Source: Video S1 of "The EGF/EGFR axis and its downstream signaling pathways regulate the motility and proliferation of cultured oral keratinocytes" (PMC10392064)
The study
The authors grow primary human oral keratinocytes, taken from oral mucosa samples and used at passage 2 to 5, in serum-free, feeder-free culture. They change growth supplements or add inhibitors of signalling proteins, film the cells, measure cell and colony motion with optical-flow software, and separately count cells to obtain population doubling time.

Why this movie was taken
It is the no-EGF control for the inhibitor experiments. Cells were plated in complete medium for about 24 h, then switched to basal medium without epidermal growth factor (EGF) and without inhibitor. The view is a single phase-contrast field with no fluorescent marker; cells appear with bright edges on a grey background. Images were taken with a 4x objective every 15 min for 24 h (97 frames in the file). No clock or scale bar is visible in the frames shown.

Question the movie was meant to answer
How do the cells and their groups move and behave over a day in medium lacking EGF?

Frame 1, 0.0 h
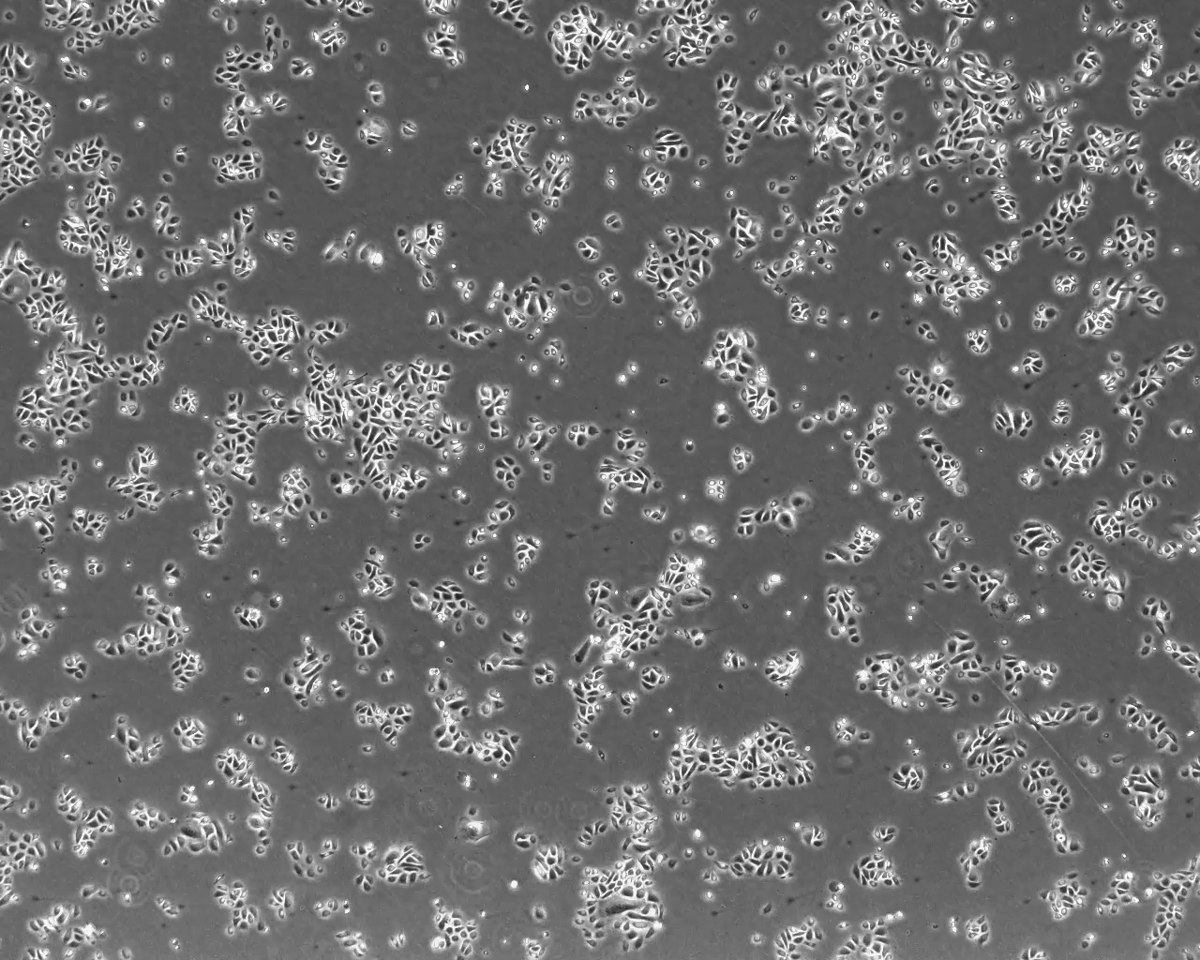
Oral keratinocytes are the epithelial cells that line the mouth; in culture they crawl by pushing out actin-driven lamellipodia and gripping the substrate through integrins, while cadherin junctions and desmosomes hold neighbours together. In other keratinocyte work, EGF binding to its receptor activates ERK, PI3K and Src-family signalling, which speeds lamellipodial protrusion, loosens cell contacts and supports division. These cells attached for about a day in complete medium and then lost added EGF, so the movie asks how much movement remains without that input. Keratinocytes also make their own EGF-receptor ligands, such as amphiregulin and TGF-alpha, so receptor signalling may not fall to zero.

At the start, the cells have settled mostly into small islands of a few to some dozens of cells, some joined into irregular chains and larger patches, with bare substrate between them. Most are flattened, compact and polygonal or slightly elongated, with bright phase edges where they abut, and few single cells lie apart. The islands could come from cells crawling together, dividing, or landing as clumps; one frame cannot separate these. Scattered small, bright round bodies are probably loosely attached, dying or mitotic cells. A few much larger, spread cells within islands may be differentiating. Motion cannot yet be judged.

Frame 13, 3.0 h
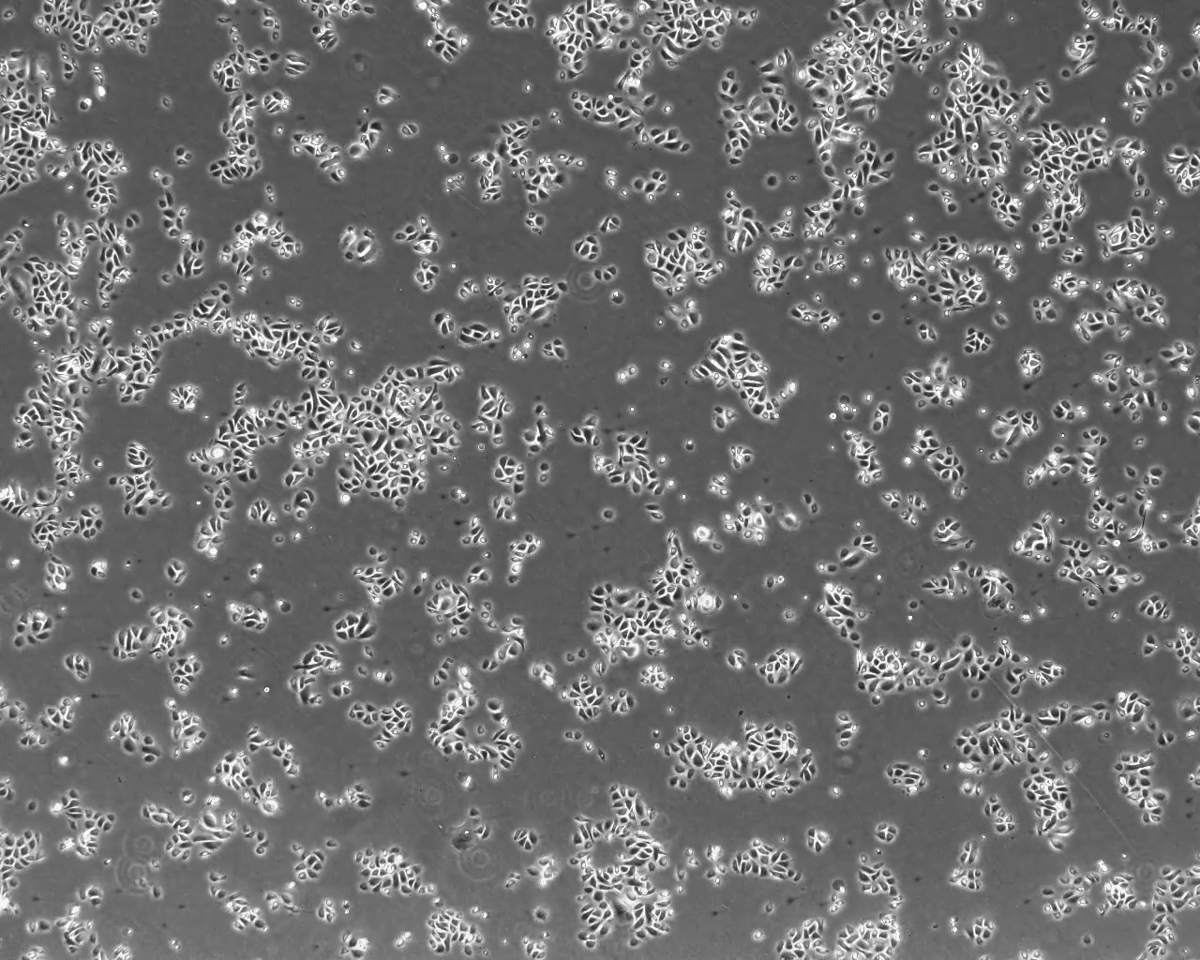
Without added EGF, the keratinocytes keep crawling, mostly by rearranging within and between neighbouring islands rather than dispersing into open substrate. Islands change outline from one half hour to the next yet stay near their starting positions, with no shared direction across the field. An elongated central island draws into a more compact patch, a two-lobed one nearby becomes roughly triangular, and on the left cells close up into a more continuous arched chain. In the crowded upper right, cells regroup into denser patches, with contacts both forming and opening.

This pattern suggests lamellipodia at island edges pulling against cadherin-based contacts: cells are mobile but mostly held by their neighbours. Autocrine receptor ligands and integrin signalling could sustain the movement, as could signalling left over from the complete medium; the movie cannot distinguish these. Many of the smallest isolated round bodies barely move, which fits dead or poorly attached cells. The cells still divide: near the left, a lone spread cell rounds up brightly at about 2.3 h and has become two small daughters lying side by side by 2.8 h. Cells entered the cycle in complete medium may simply be finishing it.

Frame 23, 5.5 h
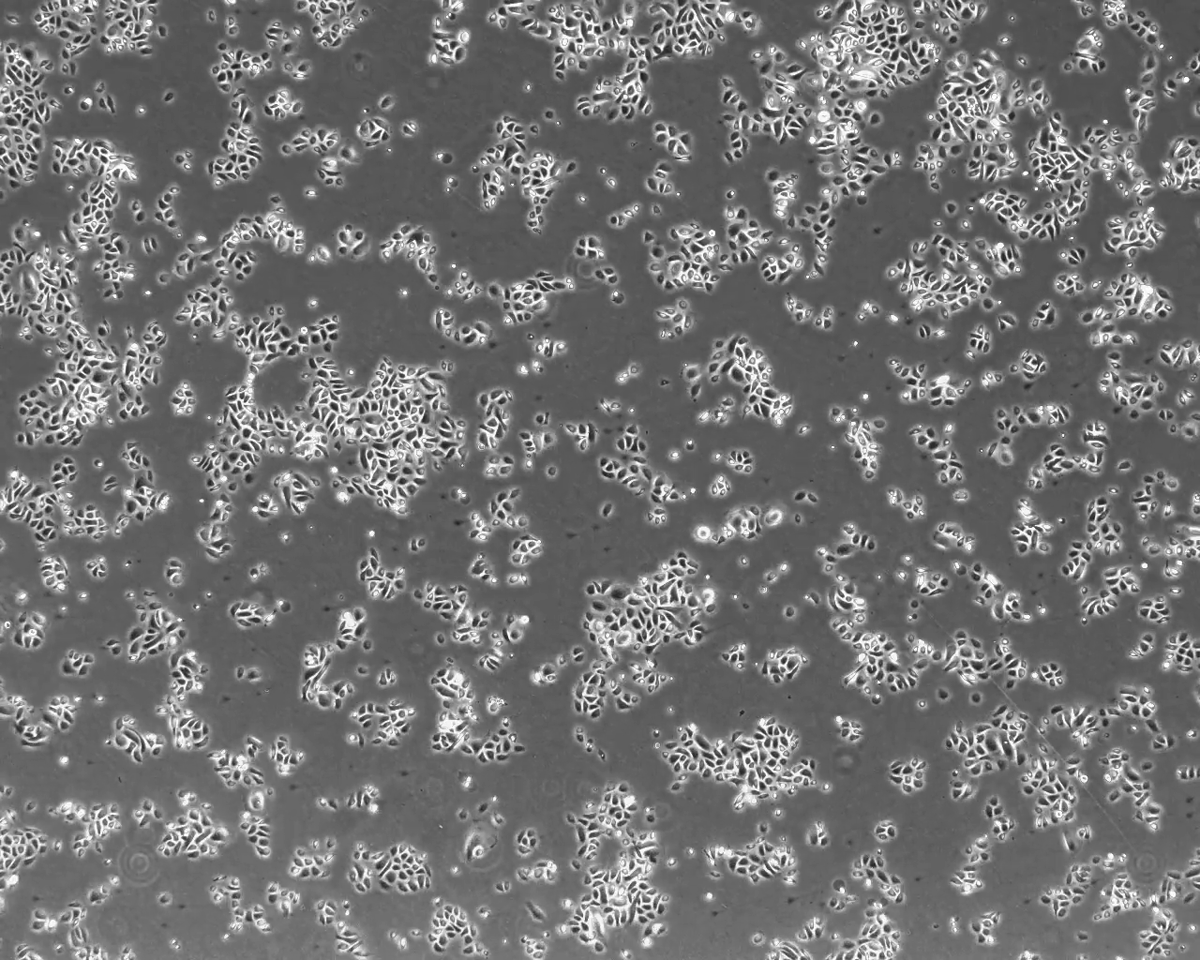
Still without added EGF, the keratinocyte groups keep exchanging contacts: cohesion pulls some together while edge traction breaks others, so the network is remodelled with little net spreading. The arched chain that had closed up by 3 h has now come apart on its left side. Its cells have gathered into a dense patch on one side and a shorter group on the other, the latter tethered to the large central-left colony by a thin strand. Elsewhere, a lower-central island and its projecting arm have drawn into one compact mass, and a strand below the upper-middle colony has partly joined it.

These changes build gradually, in different directions, which argues for local pulling rather than a shared guidance cue. Probably actomyosin tension shortens chains until weak cadherin links yield. Single cells also travel alone: near the upper left a bright, compact cell crosses bare substrate between 3 h and 5 h and joins the colony below, so neighbours do not hold every cell. Motility shows no decline by 5.5 h.

One isolated spread cell rounds up at 4.0 h and is two cells by 4.5 h, so some bright, rounded cells are mitotic, though contraction and piling up probably explain others. Occupied substrate has risen only slightly, from about 38% at the start to 42%.

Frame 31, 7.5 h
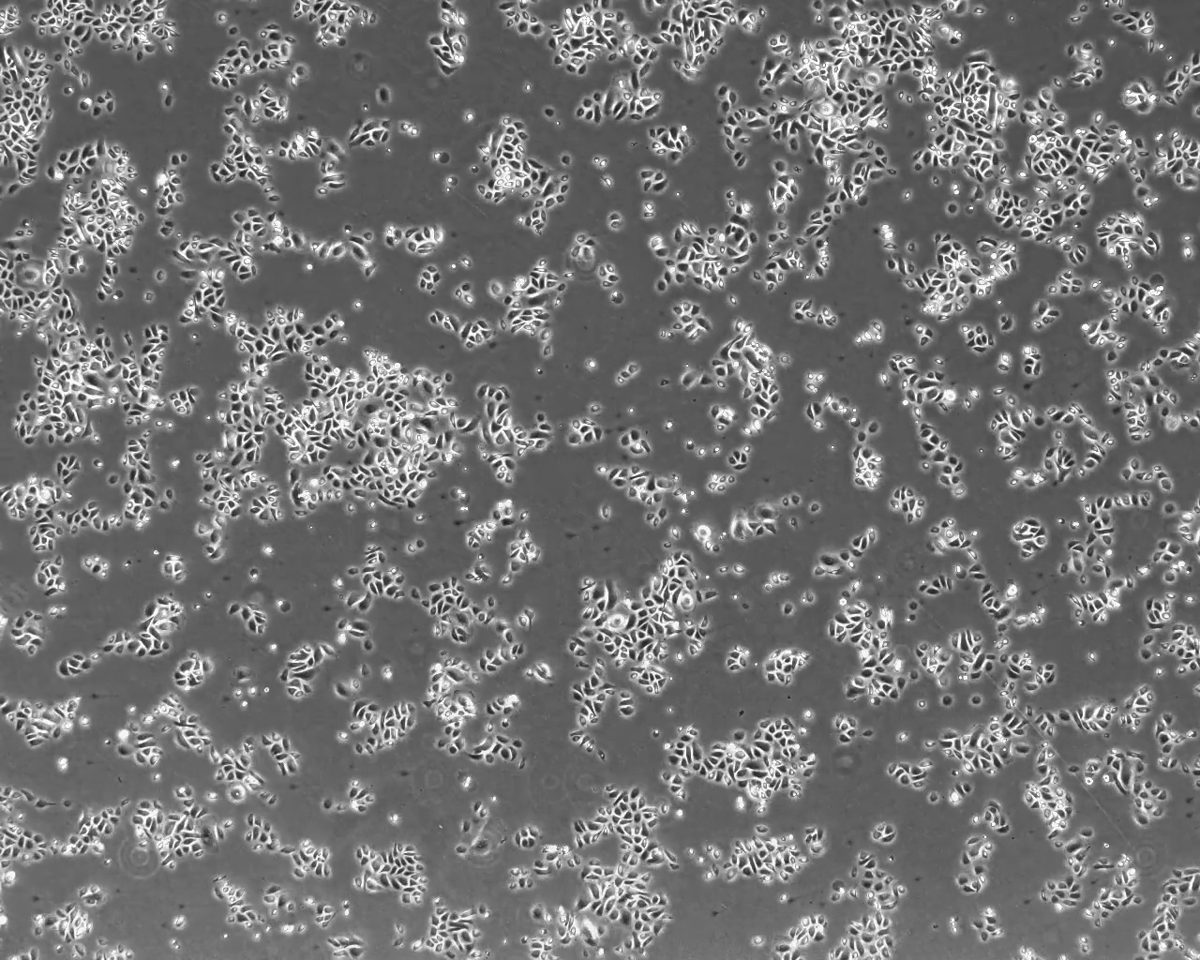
Without added EGF, the keratinocytes are still making and losing contacts at a pace much like before, and strained links do not always fail. The thin strand tethering the shorter group to the large central-left colony has widened into a several-cell bridge, and the gap beside it has narrowed. Probably cells crawled in along the strand, adding cadherin contacts to share the load.

To the right, two small groups first extend toward each other and then link into an open ring by about 7 h, while two neighbouring clusters line up as a chain. Near the top, by contrast, a lower lobe has separated from its parent colony, and the central island has stretched into a curved band. Lamellipodial traction opposed by junctional tension could produce both outcomes. Most groups remain near their earlier positions, so this is still local remodelling, not dispersal. Large round cells within the lower-central colony may be differentiating. Cells also divide within groups: below the crowded upper right, a flat cell in a small group rounds up at 6.5 h and leaves two smaller neighbours in its place by 7 h. Islands therefore gain cells by division as well as by contact.

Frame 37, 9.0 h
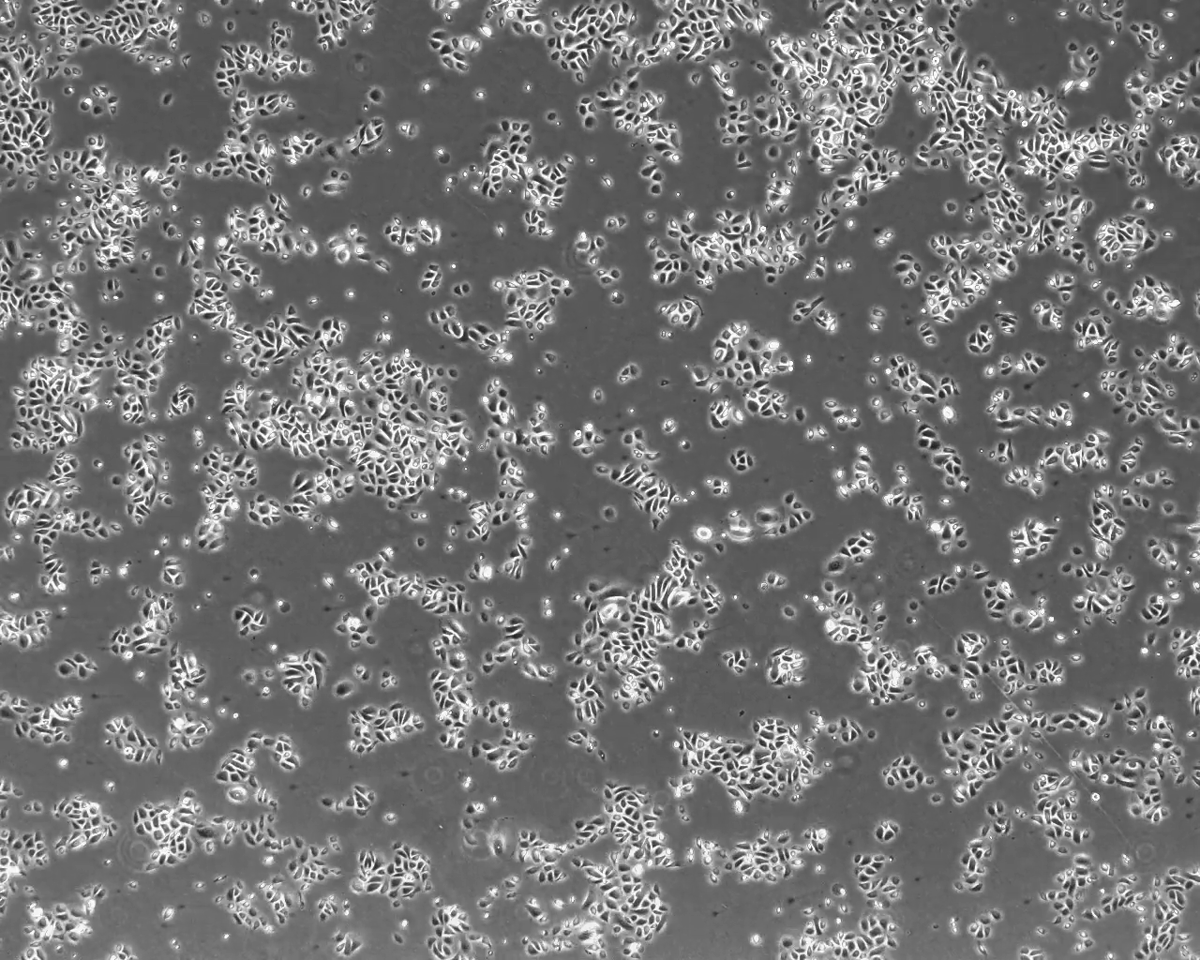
The keratinocytes are still mobile without added EGF, and this interval shows how short-lived their contacts can be. The open ring linked by about 7 h loses its curved side around 8 h; its remaining cells settle into two separate, roughly parallel strands by 9 h. New cadherin contacts may yield before desmosomes strengthen them, although cells crawling apart could open the ring without much tension.

Other contacts persist and expand. Below the crowded upper-right region, a colony and the cells above it extend toward each other, meet by about 8.5 h and form a continuous band. To its left, an island elongates sideways and takes in nearby cells, while the curved central band rounds into a broader patch. Beside the large central-left colony, a compact group stretches into a chain toward the cells below.

These opposite outcomes occur together, so the lack of added EGF has not locked colonies into stable sheets. Nor has it stopped proliferation: toward the lower right, a lone spread cell rounds up at about 7.8 h and separates into two daughters by 8.5 h, so new cells and regrouping enlarge colonies together.

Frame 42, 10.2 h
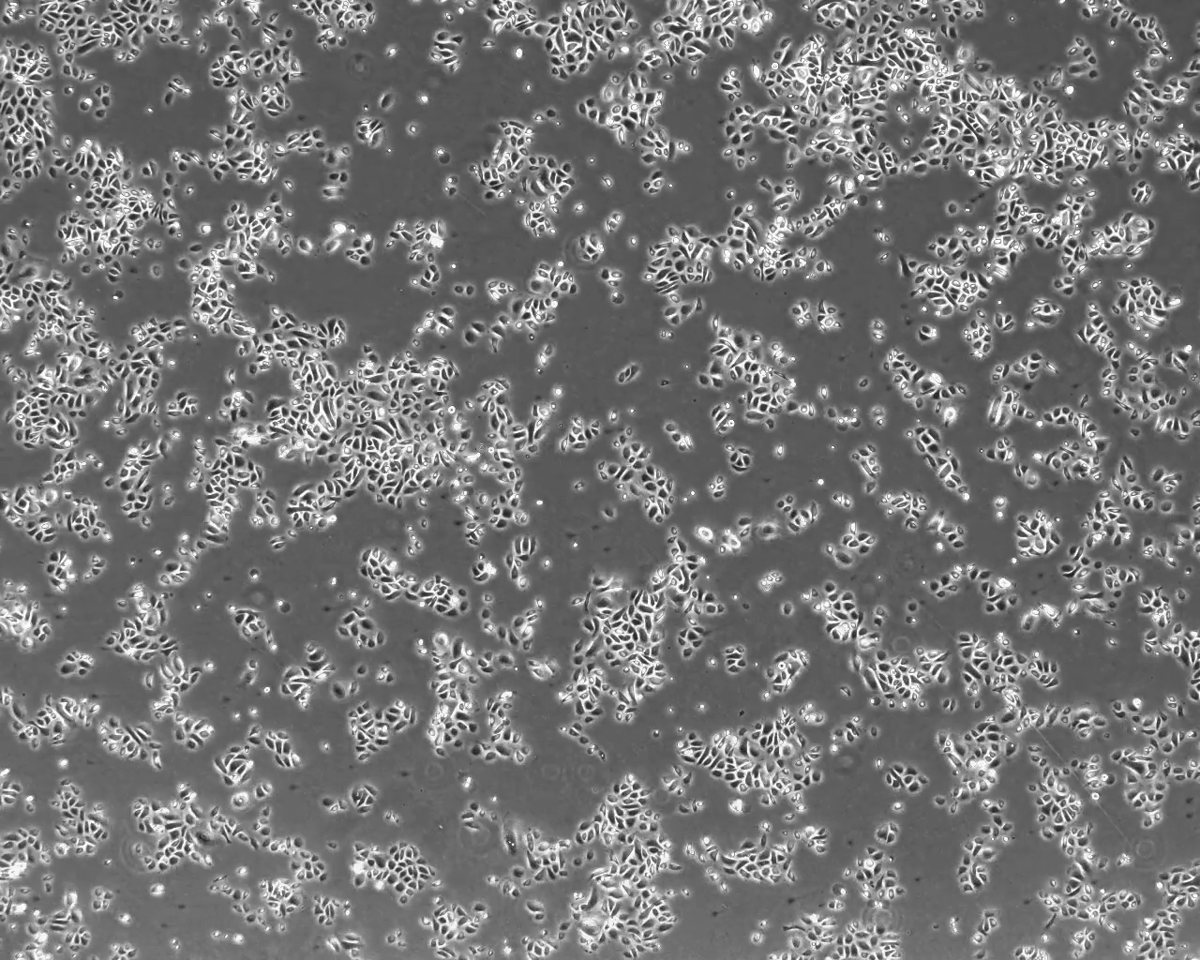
Without added EGF, the keratinocytes continue to redistribute contacts, and the large central-left colony shows how one group can gain neighbours on one side while thinning on another. Its upper-left arm merges into the main body as a continuous diagonal sheet while its left flank draws in. The group below that flank stretches downward, sending a loose file of cells toward the next cluster by about 10 h. Probably edge cells crawl outward while actomyosin tension, passed through cadherin contacts, reshapes the interior. On the right flank, looser and brighter cells narrow the gap to the adjacent chain; their rounding could reflect weak adhesion or mitosis.

Below this colony, the horizontal arm of a bent chain has drawn clear of its vertical limb by about 9.3 h, and both pieces persist. The arm itself narrows between its two lobes at that time and then fills in again by 9.8 h, so loss and repair of contact occur within half an hour in one small group.

Movement shows no slowing by 10.2 h. On the right, a bright rounded cell at 9.0 h is replaced by small paired cells by about 9.5 h, which fits continued division.

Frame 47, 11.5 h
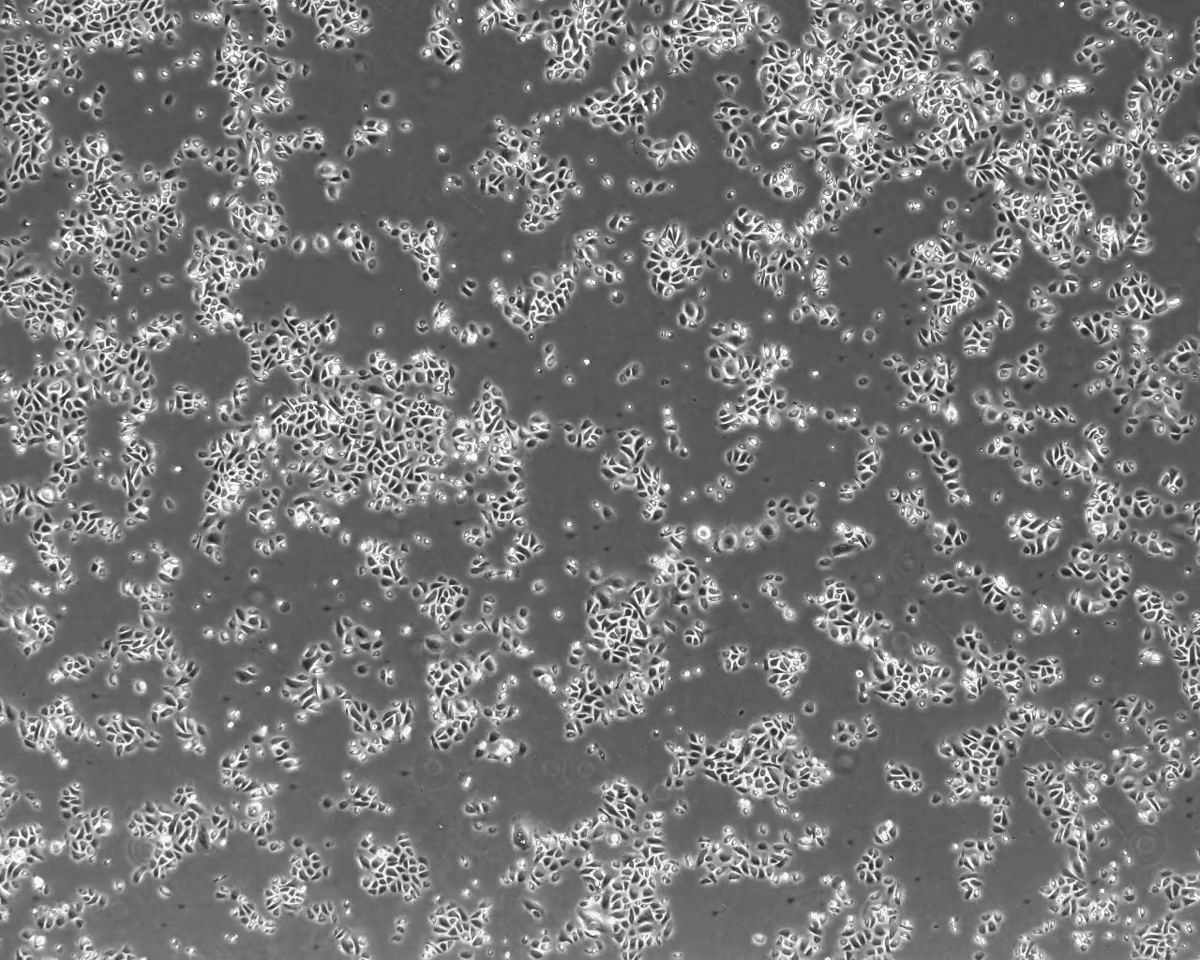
The keratinocytes in EGF-free medium still rework their contacts, and the large central-left colony now gains cells by drawing in neighbours on both flanks. The loose file running down from its left-flank group persists until about 10.8 h, then parts by 11.0 h. The upper cells shorten back and broaden against the colony, closing much of the gap between them, while the lower cells stay behind with the cluster below. On the right flank, the looser cells and the adjacent chain merge with the colony. Probably a file one or two cells wide has too few cadherin contacts to bear contractile pull, whereas a broad front of contact spreads that load.

Just below, a bent two-lobed chain thins at its middle and resolves into two compact islands by about 11 h, consistent with cohesion within each lobe outcompeting the narrow link. In the crowded upper right, cells consolidate downward into a denser patch. Movement has not slowed. Division adds to this recruitment: near the right edge, a flat cell rounds up at about 10.3 h and two small daughters lie there by 10.8 h. Cells now occupy about half the substrate, up from 38% at the start, while remaining as compact as before.

